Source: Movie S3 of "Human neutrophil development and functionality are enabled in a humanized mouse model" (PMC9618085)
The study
The authors engineer immunodeficient mice carrying human cytokine genes, engraft them with human CD34+ blood stem and progenitor cells, and examine the human neutrophils that arise, comparing them with neutrophils taken from people.

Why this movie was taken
It is one of two movies of the comparison sample, neutrophils from fresh human bone marrow; Movies S1-2 show human neutrophils from the bone marrow of engrafted mice. Neutrophils were isolated by positive selection and placed in an EZ-TAXIScan chamber at 37 °C. About 10,000 cells were loaded into the lower reservoir and 1 µl of 1 µM IL-8, the test attractant, into the upper reservoir. Single panel; no fluorescent marker is mentioned, so colours do not report a molecule. Images were taken every 30 s for 20 min, which fits the 41 frames. No clock or scale bar is visible in the frames examined.

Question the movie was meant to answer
How do neutrophils from human bone marrow behave when IL-8 is placed on the opposite side of the chamber, and, if they move, in what direction and how fast?

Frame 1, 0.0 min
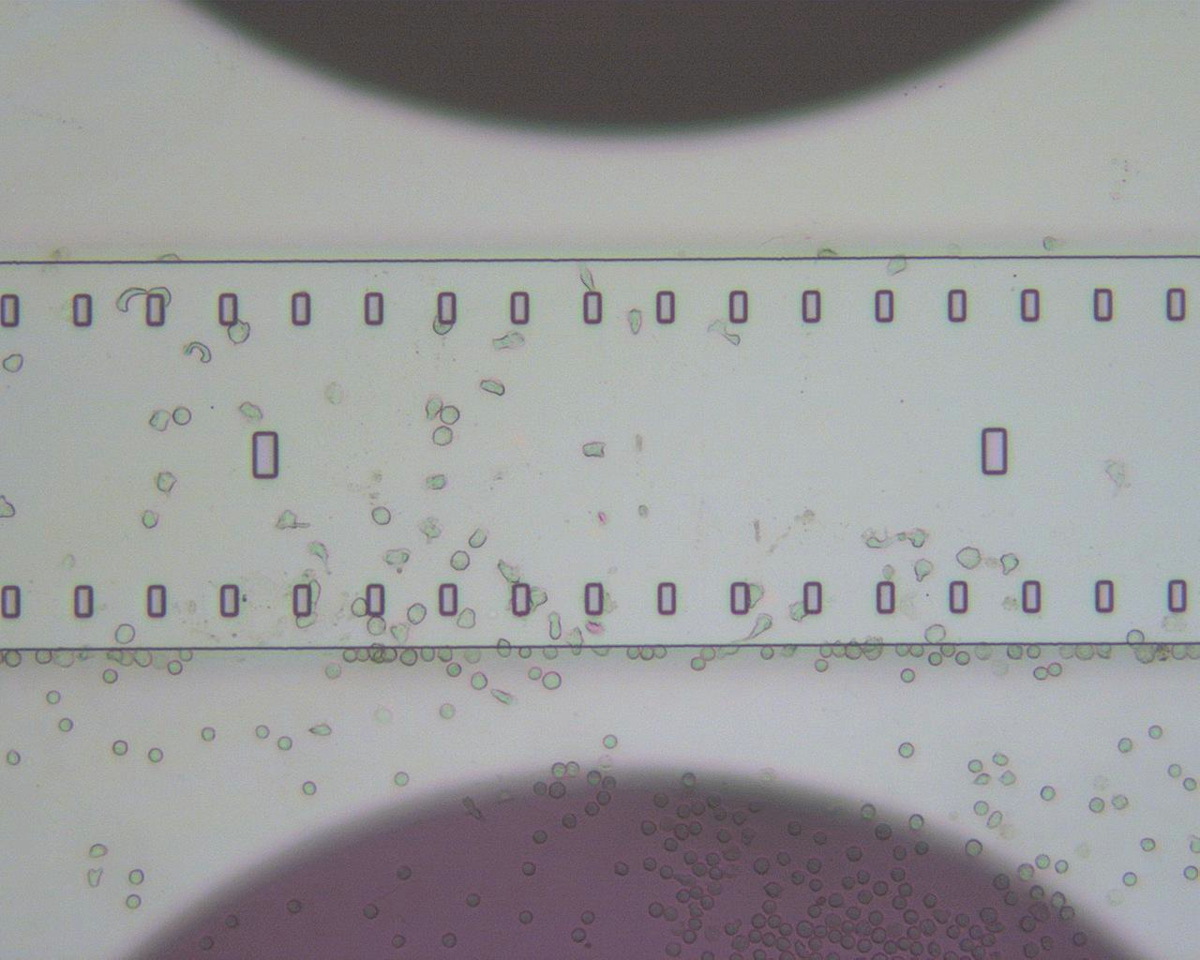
Human bone marrow neutrophils are about to be tested for their ability to read an IL-8 gradient. They start in the lower reservoir and face a shallow, pillared terrace; IL-8 diffusing from the opposite reservoir should be most concentrated on the far side. In neutrophils generally, IL-8 binds CXCR1 and CXCR2, and Gi signalling through PI3K and Rac drives actin assembly at the front, while RhoA and myosin II contract the rear. A cell that senses more IL-8 on one side can thus crawl that way. Bone marrow also holds immature neutrophils, which probably vary in receptor level and motility.

Most cells are still round and unpolarized, crowded in the reservoir or lined up along the terrace's near edge, where the gap narrows and they probably have to deform to enter. A minority is already on the terrace, mostly near the entrance, and many of these are elongated or irregular. One just inside has a broad body and a thin tail trailing back to the edge, as expected of a polarized neutrophil with its front toward IL-8. A few lie close to the far side, so some cells probably entered before recording or were carried in during loading. A single frame cannot separate these or show direction or speed.

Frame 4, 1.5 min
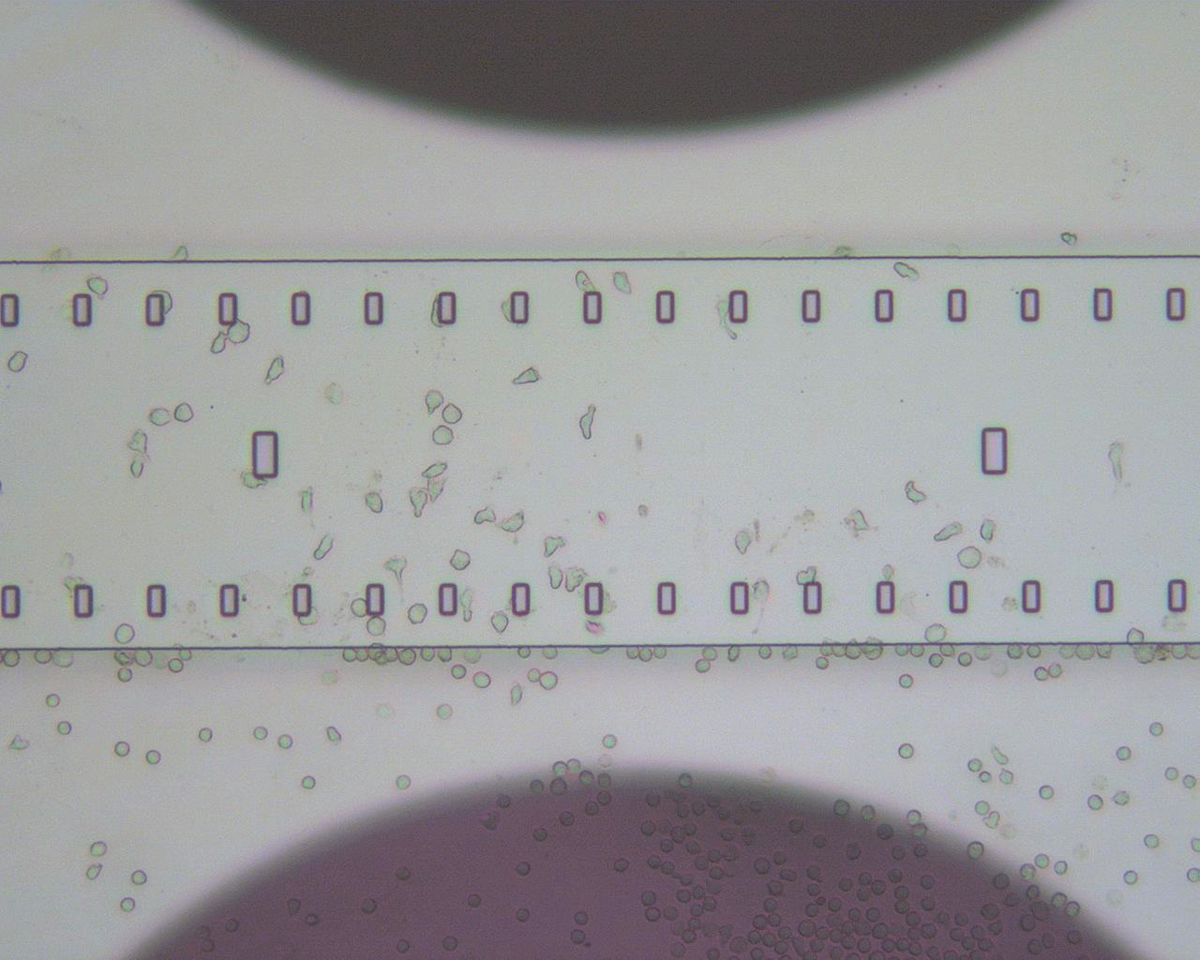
Neutrophils already on the terrace are crawling, mostly up the expected IL-8 gradient. Near the entrance, one rounds a pillar and another leaves a small cluster, each advancing about 30-35 µm in 1.5 min if the terrace is the standard 260 µm from edge to edge for this chamber type [PMC5374612]. That is 20-25 µm/min, ordinary for neutrophils: healthy human blood neutrophils averaged about 21 µm/min in another device [PMC6177179]. A mid-terrace cell first reshapes, then elongates toward the far side, probably as actin assembly settles at one front. Some paths run sideways, so steering is imperfect.

The tailed cell supports the earlier reading: its body moves forward to the pillar row, then slows while its thin tail still trails, perhaps because rear adhesions release slowly. Another cell squeezes over the near edge and onto the terrace, so entry is active now.

Most reservoir and edge cells, and several round terrace cells, barely move. The latter sit beside crawling cells, so missing gradient alone is an unlikely explanation; immaturity or low receptor levels could be.

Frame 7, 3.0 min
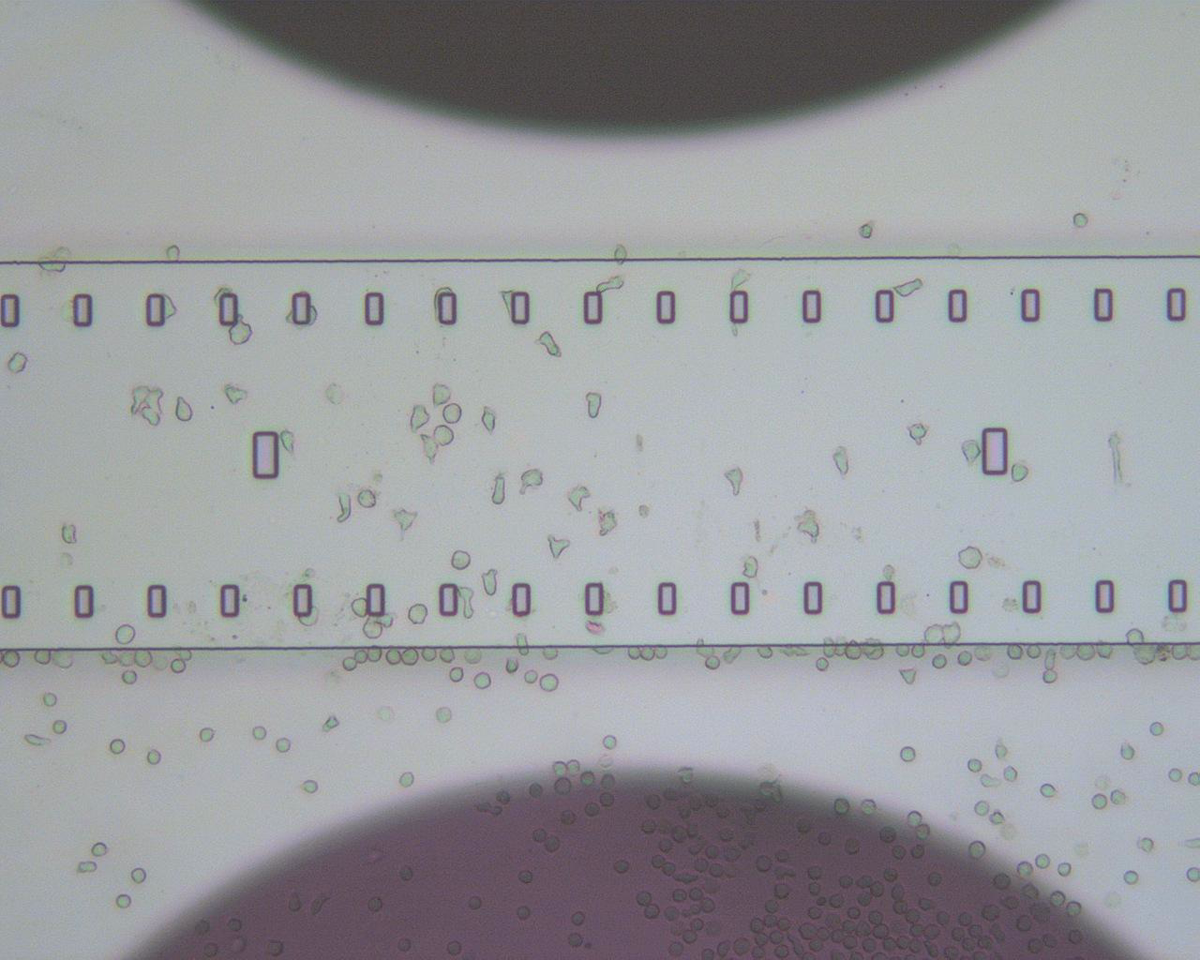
The IL-8 response has become a directed procession, with polarized cells keeping their fronts toward the far side and the leaders leaving the terrace. Nearly every cell that moves goes forward, several in the near half and mid-terrace covering about 35-55 µm in 1.5 min, or 25-40 µm/min on the 260 µm terrace, faster than at the start. Some show a broad front and tapered rear, consistent with actin pushing ahead and myosin II retracting behind.

At the far row, one cell passes a pillar with its tail trailing. Another crosses the far edge, and cells beyond that edge now look rounder, probably because the deeper space releases confinement or the gradient there is shallower.

Behind them, a reservoir cell approaches the near edge and another straddles it, so entry continues cell by cell. A round terrace cell becomes teardrop-shaped without clearly advancing, so some quiet cells may simply polarize late. Others stay round and still, leaving immaturity possible for them.

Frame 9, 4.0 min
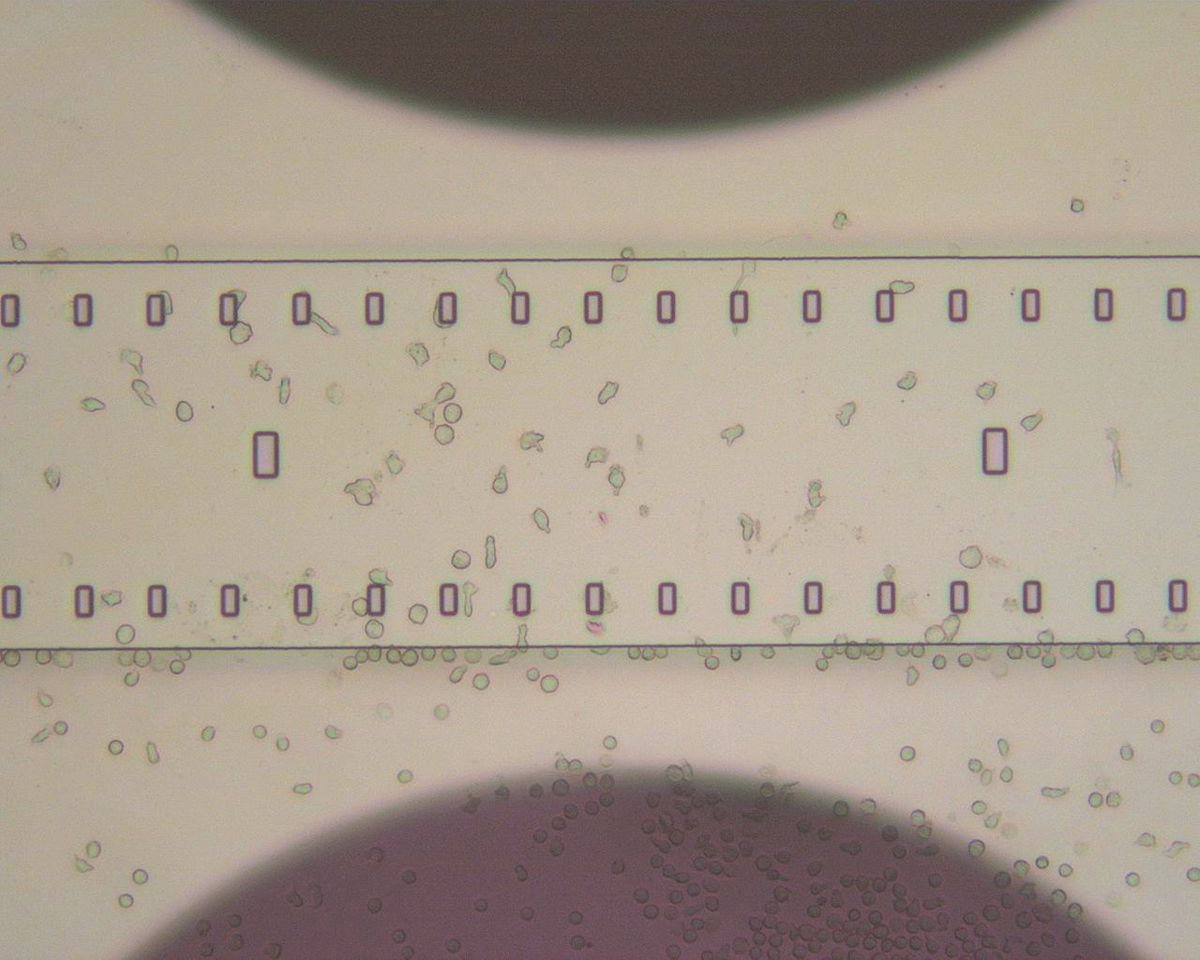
The IL-8 response is strongest in mid-terrace, where neutrophils already polarized advance about three to four cell diameters in one minute, the quicker ones at roughly 35-40 µm/min on the 260 µm terrace. Two cells beside the large pillar pass it on opposite sides and keep heading for the far side, so the obstacle diverts them without erasing their polarity. In a cluster, two neighbours separate and elongate.

Movement is slower at the far pillar row, where one cell lies sideways against a pillar, and beyond the far edge, where rounded cells advance only one or two diameters. Lost confinement, a shallower gradient or receptor desensitization could each explain the latter.

Recruitment is brisk: one cell crosses the near edge and is already between the near-row pillars, a cell that straddled the edge clears it, and another spreads just inside. A few reservoir cells turn from round to elongated with little displacement, so polarization can precede crawling. Several round terrace cells remain still, including an unusually large one that may be immature or simply flattened.

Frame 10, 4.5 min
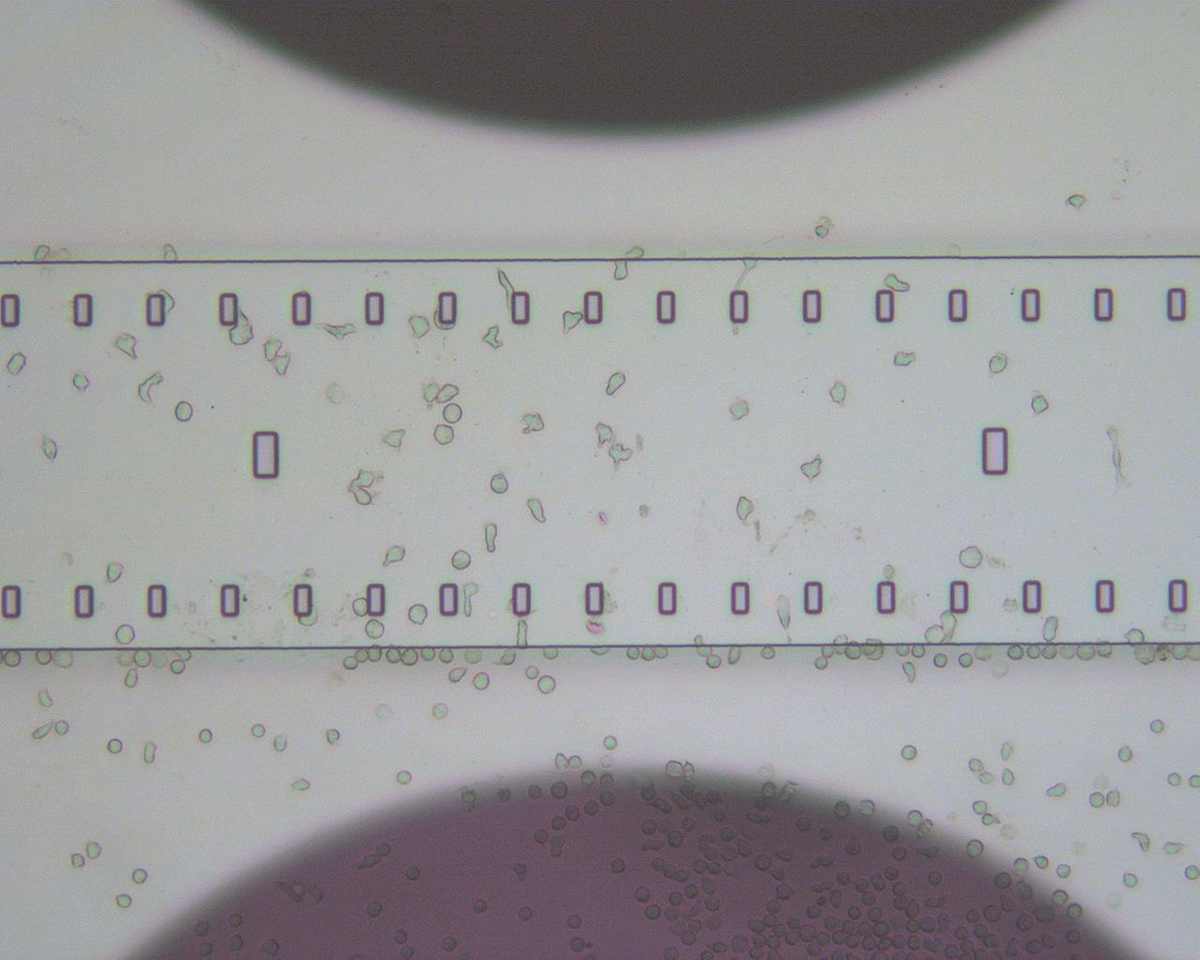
Mid-terrace neutrophils keep climbing the presumed IL-8 gradient, most moving one to two cell diameters in 30 s, about 20-40 µm/min with a 10 µm diameter. The pair that passed the large pillar continues toward the far side. Several elongated cells become compact while still advancing, consistent with myosin II pulling in the rear after the front has extended. Polarity can also lapse: a teardrop-shaped cell in mid-terrace rounds up and stalls as its neighbours move on.

At the near row, a fan-shaped cell narrows and advances with a thin tail behind it, while another stretches inward from the edge. The large round cell and several other round cells have not moved.

Guidance looks weaker at the far side. The cell lying against a pillar barely shifts, and one beyond the edge moves sideways and slightly back, so steady advance there no longer holds. A shallow gradient, desensitization or poor traction could explain this.

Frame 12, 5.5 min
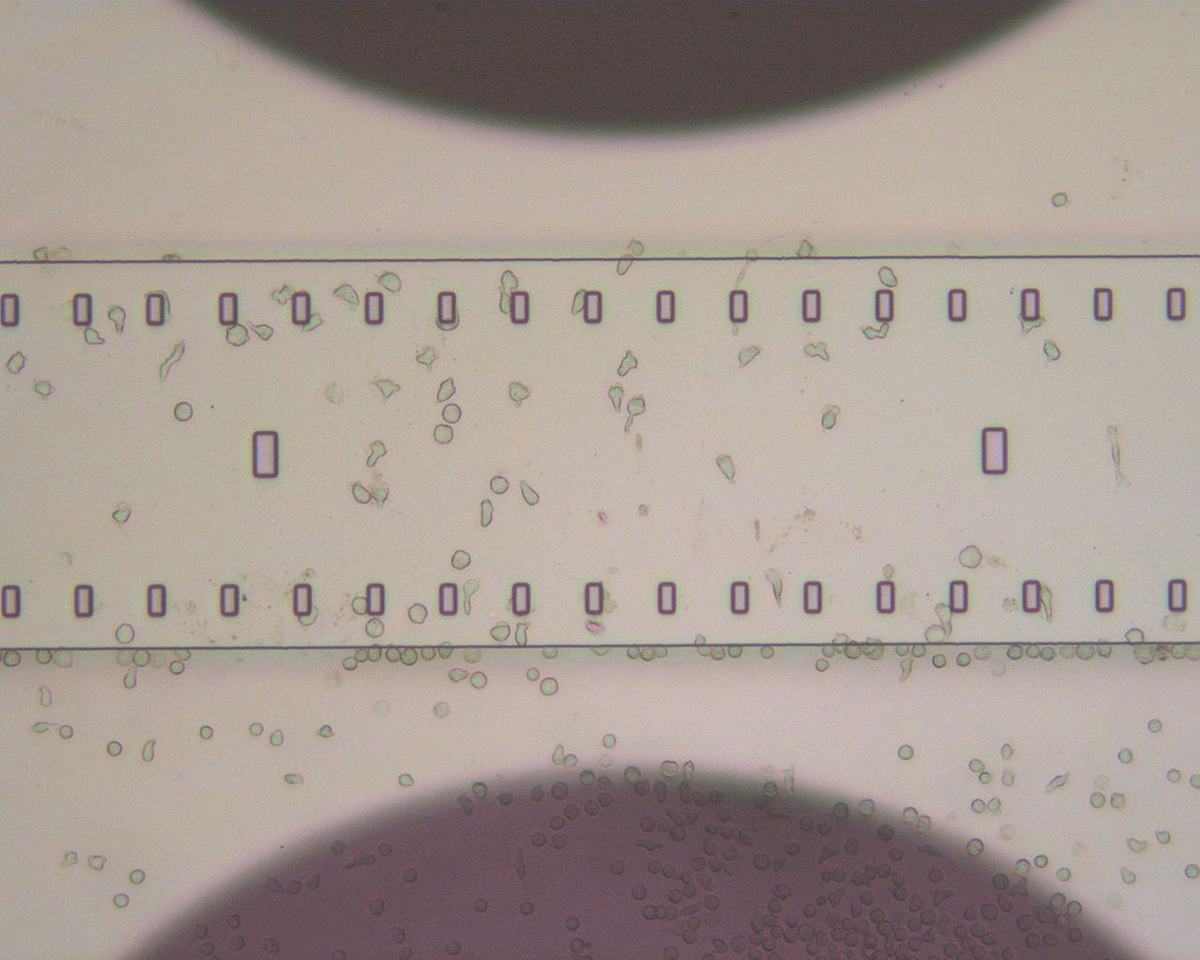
The chemotactic wave is reaching the far pillar row, where neutrophils slow after crossing mid-terrace steadily. Mid-terrace cells still advance at roughly 25-40 µm/min on the 260 µm terrace, and one trails a thin tail. Several cells nearest the far row slow in the second 30 s, and one slides sideways, then spreads against a pillar. Contact or a flatter IL-8 profile could explain this. The sideways cell resting on the far side of a pillar rounds up but gains little ground.

Beyond the far edge, one cell reverses and comes back to the edge, while the cell that had drifted sideways keeps doing so and rounds. This suggests weak guidance there, through a shallow gradient or desensitized receptors, although local flow could contribute.

At the near row, a cell stretches beside a pillar and another appears just inside the edge, so entry continues slowly. The large round cell and other round cells remain still despite moving neighbours, so non-responsiveness persists.

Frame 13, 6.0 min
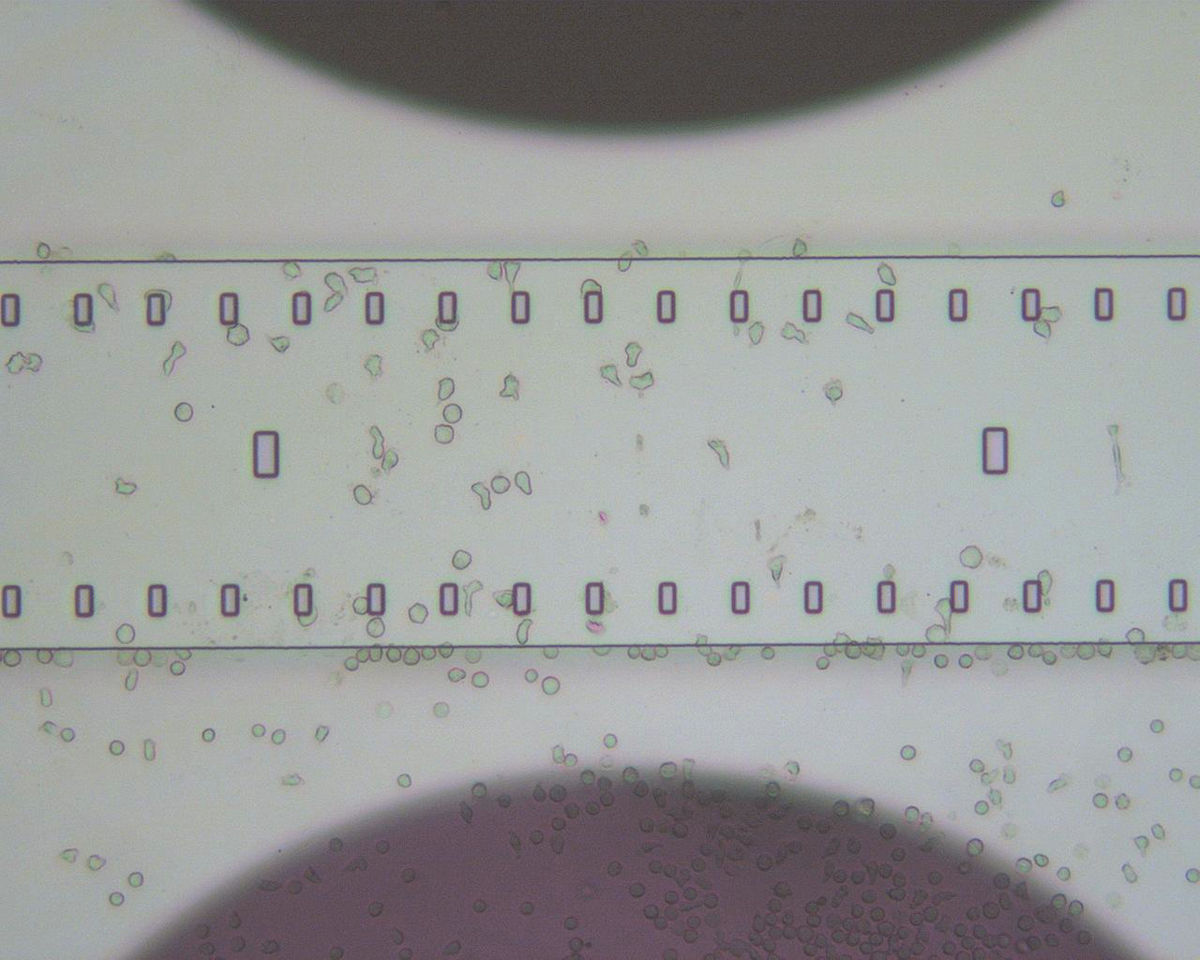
The neutrophils keep climbing toward the IL-8 side, but contact with pillars increasingly shapes the last part of their route. The cell spread against a far-row pillar peels off sideways and elongates obliquely, while another slides around its pillar as a follower moves up to touch it. Each probably retracts the blocked protrusion and builds actin at a free edge. Two neighbours approaching this row still advance one to two cell diameters, one diagonally, so guidance persists here.

Mid-terrace speed is uneven: the quickest cells cover roughly one and a half to two diameters in 30 s (30-40 µm/min at 10 µm per diameter), others less than one. At the near row, two tailed cells move inward as their rears shorten, consistent with myosin II-driven retraction.

Cells at and beyond the far edge hardly move. No new entry is clear, and most edge cells, along with the large round cell, remain still, so advance currently depends mainly on cells already inside.

